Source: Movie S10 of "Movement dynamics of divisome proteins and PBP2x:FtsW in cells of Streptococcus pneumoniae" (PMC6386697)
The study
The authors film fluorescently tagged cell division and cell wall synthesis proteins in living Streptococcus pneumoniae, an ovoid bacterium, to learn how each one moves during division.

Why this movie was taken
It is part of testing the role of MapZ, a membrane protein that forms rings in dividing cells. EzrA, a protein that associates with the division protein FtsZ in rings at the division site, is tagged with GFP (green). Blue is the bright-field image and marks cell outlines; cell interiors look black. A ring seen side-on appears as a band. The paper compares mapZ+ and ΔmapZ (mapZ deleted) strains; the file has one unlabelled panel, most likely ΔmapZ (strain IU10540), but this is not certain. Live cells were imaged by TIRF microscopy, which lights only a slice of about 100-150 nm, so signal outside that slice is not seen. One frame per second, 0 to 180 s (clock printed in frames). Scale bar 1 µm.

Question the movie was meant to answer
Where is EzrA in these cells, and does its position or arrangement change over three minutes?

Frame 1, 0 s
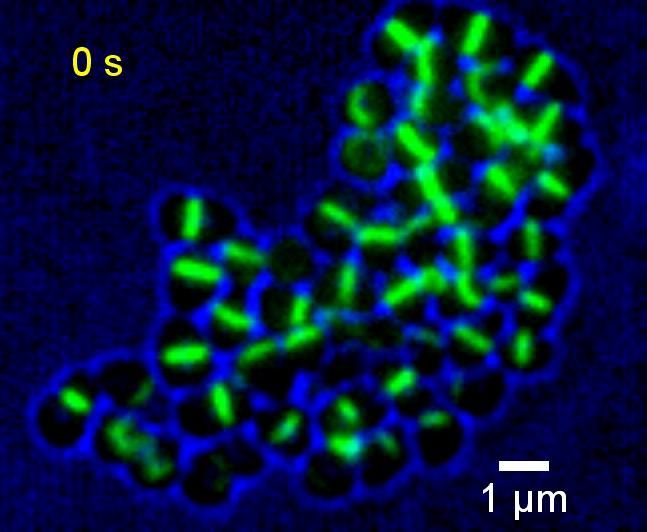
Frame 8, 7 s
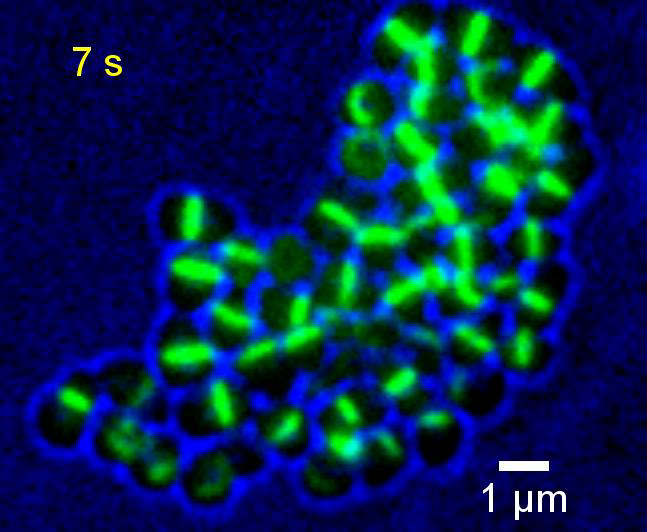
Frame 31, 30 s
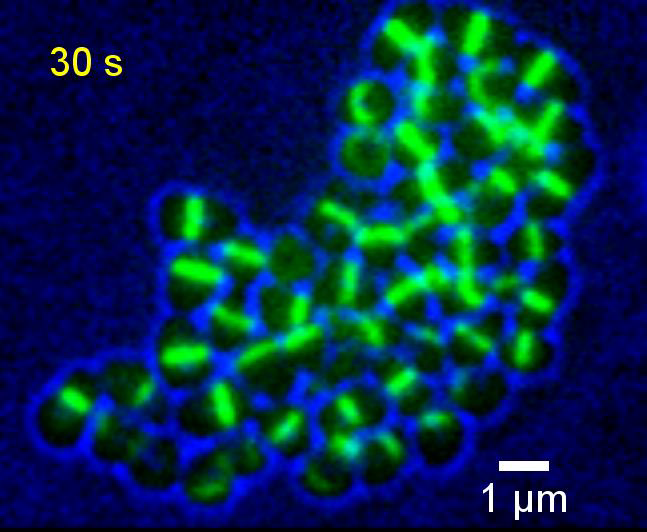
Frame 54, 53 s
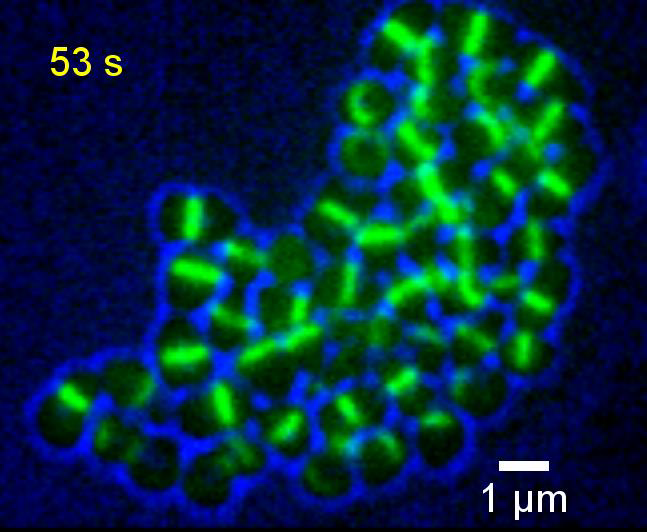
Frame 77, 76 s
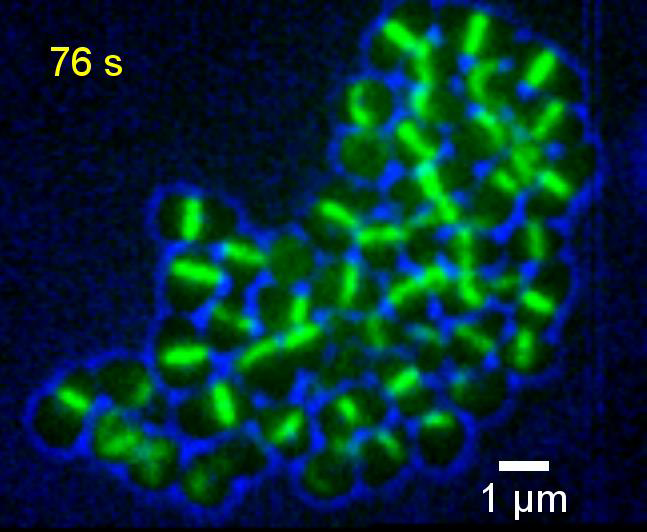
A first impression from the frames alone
EzrA repeatedly fills and empties ringless cells, perhaps with a rough rhythm. Seen: both cells are rich in EzrA at 0-7 s, nearly empty around 36-50 s, rich from about 66-92 s, weak near 102-108 s, streaked at 118 s, and weak in at least one cell at 145 s. One is bright again at 154-168 s. The last three maxima are roughly 40-45 s apart, while the first interval is longer. Nearby compact rings keep their place. Inference: filaments may cycle through assembly and disassembly, or one or two bundles may circle the cell and cross the TIRF slice. At the published speed of about 30 nm/s, one lap of a cell about 0.9 µm wide takes about 95 s, so two bundles on opposite sides would give about 47 s. No pneumococcal EzrA oscillation is described in the background.

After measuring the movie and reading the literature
EzrA repeatedly fills and empties one ringless cell pair
In one joined pair of pneumococci lacking the guide protein MapZ and without a fixed division ring, the division protein EzrA came and went at the viewed surface two to three times in three minutes; it resembles the unstable streaming the authors reported, and neither a rhythm nor a dependence on losing MapZ is shown.

Two tests the first reader's idea needs did not support it. Autocorrelation finds no rhythm beyond correlated noise, and dependence on MapZ loss cannot be tested, because no matched mapZ+ EzrA-GFP movie was found.

Pneumococci normally place new division rings where MapZ marks the future site. This movie shows EzrA-GFP in cells lacking MapZ. In one pair of patchy neighbours, probably two lobes of one dividing cell, EzrA in the visible slice starts high, falls to a minimum at 28-34 s, peaks at 79-85 s, dips at 102-107 s and peaks again at 122-123 s. Lobe 2 has a clear third peak at 163 s; lobe 1's third is weak. The swings are 5- to 8-fold against 4-6% variation in four stable rings, with negligible drift for most of the movie. These two lobes are the only 2 of 36 spots in the movie that vary this strongly. The display brightens over the first 20 s, so amplitudes are not absolute.

Power at 35-60 s is marginal (p 0.01-0.12), in a band chosen after seeing the data. Two or three refills in one pair cannot settle a rhythm.

The frames suggest wandering bundles. Signal starts at the far pole and neck, spreads as streaks, condenses, and then the second lobe fills. In lobe 1 the next band lies at a quite different angle, which argues against one bundle on a fixed path; in lobe 2 the angle changes little, which does not. The lobes rise together, but this was not tested against chance and their measuring discs touch. Whether EzrA disassembles or moves to the upper side cannot be seen.

The paper reports aberrant, untimed streaming of EzrA without MapZ. Its Fig. 6B example matches by eye the cell beside this pair, and that kymograph also shows a second burst starting. In wild type, FtsZ filament reappearance is mostly random, with an excess near 32 s that the authors say laps cannot explain.

Comparison movies cut both ways. EzrA-mNG (0 of 19) and FtsZ-sfGFP (0 of 21) showed no such spots, but GFP-FtsA did in 7 of 26, one near background, with several intervals of 36-42 s. Ordinary intermittent filaments therefore remain a serious rival. A later paper from the group confirms that EzrA and FtsZ stream together in ΔmapZ cells.

What remains unreported in the passages read is repeated, near-synchronous refilling of one joined pair: a small extension of known streaming. Longer whole-cell imaging of many ringless ΔmapZ and mapZ+ EzrA-GFP cells would decide.

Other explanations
1. Ordinary intermittent nascent-ring filaments, not caused by MapZ loss (about 17%). For: S7 FtsA bursts with similar spacing; wild-type reappearance times in Fig. 1E. Against: 0 of 19 EzrA-mNG and 0 of 21 FtsZ spots swing this much; lobe 1's bands change angle.
2. One or two bundles circling steadily, about 47 s per half lap (about 10%). For: about 37-44 s between the clear later peaks, published speed about 30 nm/s, lobe 2's angle nearly kept. Against: lobe 1's angle changes by about 90 degrees, the first interval is longer, and there are only 2-3 intervals.
3. A true assembly-disassembly oscillator shared by both lobes (about 7%). For: r 0.7, post hoc band power. Against: no significant autocorrelation. Not excluded with three cycles.
4. The pair rocking in and out of the slice (about 4%). For: the lobes co-vary. Against: streaks change shape, lobe 2 is dim while lobe 1 is bright at 139-146 s, and outline and nearby rings stay still.
5. Focus, laser or display change (about 2%). Against: stable rings vary 4-6%; display scaling affects mainly the first 20 s.

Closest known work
Nearest: PMC6386697 (source; passages and Figs 1, 5, 6 opened). Same streaming and same movie; its example shows one burst with a second starting. Left as new: two to three refills of one joined pair, nearly in step.
PMC8687745 (passages opened): EzrA and FtsZ co-localise and co-move in nascent rings and in delayed, aberrant streaming in ΔmapZ; no repeated cycles or period in the passages read.
PMC12288466 (passages opened): S. suis EzrA follows FtsZ through the cycle; no oscillation in the passages read.
PMC8079713 (not opened, search result): FtsZ treadmilling in B. subtilis ring condensation.
PMC7858058 (not opened, abstract only): B. subtilis Noc limits migration of FtsZ protofilaments; analogous, different protein.
S. mutans FtsZ streaming (about 7% of dividing cells) is known here only as cited by the source.

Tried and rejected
Rhythm by autocorrelation against AR(1) surrogates: not significant; band power marginal and post hoc. Alternating exchange between the lobes: not seen, they rise together (r 0.71). The lower-edge neighbours (205,482 and 243,455) do oppose each other weakly (r -0.42); 243,455 had an autocorrelation minimum of -0.63 (p=0.008) and a weak maximum near 80 s lag, an unplanned result in one region, not followed up. Drift, focus and display as the cause: rejected. Dependence on MapZ loss: not established. Change of band angle as a general rule: holds in lobe 1, not clearly in lobe 2.

